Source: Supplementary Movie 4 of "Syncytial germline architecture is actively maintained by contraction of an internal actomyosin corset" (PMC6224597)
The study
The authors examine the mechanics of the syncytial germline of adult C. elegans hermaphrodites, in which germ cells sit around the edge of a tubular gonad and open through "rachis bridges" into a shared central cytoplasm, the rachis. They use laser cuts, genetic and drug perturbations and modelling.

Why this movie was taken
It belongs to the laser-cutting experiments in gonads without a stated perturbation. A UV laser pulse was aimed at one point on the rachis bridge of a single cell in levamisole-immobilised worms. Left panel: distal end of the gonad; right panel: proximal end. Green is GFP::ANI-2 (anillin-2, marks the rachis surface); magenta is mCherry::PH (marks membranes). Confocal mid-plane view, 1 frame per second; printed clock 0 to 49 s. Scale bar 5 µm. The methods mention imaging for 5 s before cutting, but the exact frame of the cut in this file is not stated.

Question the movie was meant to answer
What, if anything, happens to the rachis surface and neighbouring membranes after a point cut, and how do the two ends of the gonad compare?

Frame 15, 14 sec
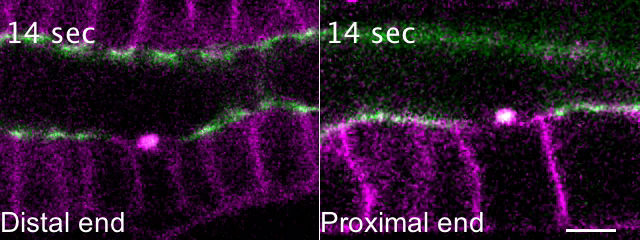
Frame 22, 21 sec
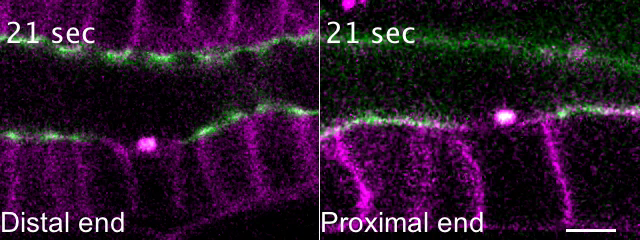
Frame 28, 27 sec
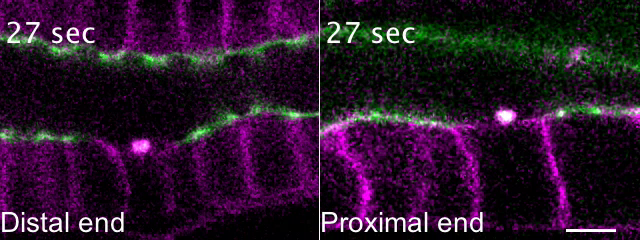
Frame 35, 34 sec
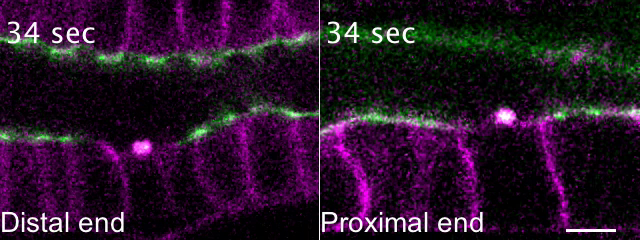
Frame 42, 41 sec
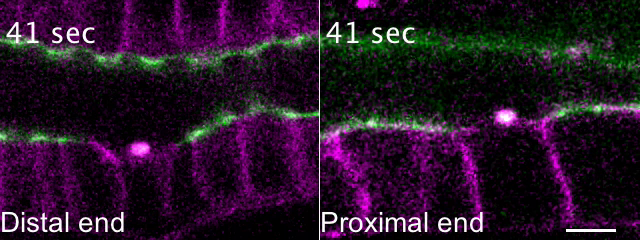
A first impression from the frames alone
Cut-cell partitions slowly bend toward the retracted ANI-2 edges, one much more than the other. From about 14 s the inner end of one partition curves away from the wound, and by 41-49 s it forms a long oblique PH strand reaching almost to the retracted ANI-2 edge. The opposite partition leans weakly the other way, most clearly at 47-48 s. The bend keeps growing after the flanking ANI-2 patches have almost stopped, so the partition follows the lining with a delay. Inference: surviving membrane tethers the partition to the still-tense lining, and the partition yields slowly near its top. The asymmetry may reflect an off-centre cut, unequal damage, or the slope of the lining on one side.

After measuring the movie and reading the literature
Cut cell's side walls dragged by recoiling lining
After one point on the tense inner lining of one worm gonad is cut, the tops of both side walls of the cut cell move 1.5-2 µm apart; one wall ends visibly bent only because the two started with different leans and moved at different speeds.

The decisive tests for a tether (a second cut, a z-stack, cuts at known offsets) cannot be run on this file, and a trend-free coupling test came out null. What follows concerns one distal cut in one gonad.

The gonad lining is a contractile sheet from which cell walls hang. Cutting it should let the wall tops move apart, and they do. The left wall's inner end moves 1.5-1.8 µm from its pre-cut position while its base moves about 0.3 µm, leaving the oblique bright strand the reader saw. Movement has begun by frames 11-13, before the gonad slips at frames 13-15, so the slip did not create it.

Two parts of the reader's account do not hold. First, the walls do not differ much in how far they move. Relative to its own base the left top shifts about 15 px and the right about 20 px. The right wall leaned towards the left before the cut and swung through vertical, so it ends looking straighter. The right trace is poorer at mid-height, but the starting lean is clear. Second, the wall does not lag a stopped lining. The left ANI-2 patch continues moving, its gap to the wall stays at 46-49 px, and the wall has completed as much of its path as the patch, or more, at matched times. An earlier plateau appears only for a thresholded green edge, whose kinetics change with threshold.

The simplest account is ordinary tension release carrying wall tops that are anchored lower down. The left neighbour also tilts, and the proximal cut, where published recoil is small, gives 0-5 px changes at the tops. Coupling itself remains inferred: the high raw correlation reflects two smooth trends, although two patches on the same lining do no better once detrended. Swelling and a contribution of tissue shear are not excluded. The right side appears faster, but left-right recoil differences depend on the reference frame.

The source paper already measures these walls: displacement is the change in their separation, and Supplementary Fig. 1f shows this gonad with the curved wall. Related laser-cut papers measure recoil in other views. None of the three other movies opened shows a second mid-plane bridge cut. The useful remainder is cautionary: judge wall displacement against its pre-cut lean, not its final shape.

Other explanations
1. Wall yields slowly behind a stopped lining (first reader). For: a fixed-threshold ANI-2 edge plateaus earlier (tau 10-18.6 s by threshold), and deeper levels move less. Against: the left patch keeps moving, the gap is constant and the wall is not later. 0.1.

2. Off-centre cut or unequal damage makes one wall bend more. For: the spot (x about 166-168) is nearer the pre-cut right ANI-2 lip (173-175) than the left (138). Against: total wall movement is similar. As an explanation of timing only, 0.2.

3. Focus change revealing another membrane. For: gonad jump at frames 13-15; strand brightening 87 to 186. Against: bend begins by frames 11-13 and continues smoothly. 0.1 as sole cause.

4. Whole-tissue shear. For: left neighbour tilts; upper lining moves 3-6 px; left wall base moves 3-5 px. Against: tops move in opposite directions; far-right wall nearly still. 0.05 as sole cause, but it may account for up to 0.6 µm.

5. Swelling or pressure in the cut cell. For: both walls move outward. Against: movement concentrated at the inner ends. Not excluded, 0.1.

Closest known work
PMC6224597 (source, opened): nearest. Same gonad, same walls; their separation is the published recoil. What is left as new is only the shape and per-wall timing, in one gonad.

PMC10112912 (opened, passages): line cuts at the rachis surface with the same markers, recoil of membranes in control and cap-1(RNAi); no wall bending in the passages read.

PMC11376560 (opened, passages): point cuts between bridges, NMY-2 foci followed for 28.5 s in apical view; no side view of walls in the passages read.

PMC6424563 (title and abstract only): ablations in Xenopus epithelium with anillin altered; general analogy.

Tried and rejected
My own first account (asymmetric lining recoil as the cause) was dropped: relative to the left wall's base the two patches move -8 and +8 px, and own-base wall movements are similar. The 0.99 correlation was dropped as evidence of coupling, since detrended r is 0.19 and stepwise r 0.02. Fitted time constants are unstable: left wall 25 s smoothed, 13.5 s single-frame, 6.1 s relative to base; second left patch 62±49 s. Arc length (67 to 78 px) was inconclusive because the tip criterion failed late. Focus-jump origin was tested and not supported. PH brightening of the strand (87 to 186, above pre-cut 133-139) was noted but cannot be separated from focus or folding. Searches found no separate report of wall bending.

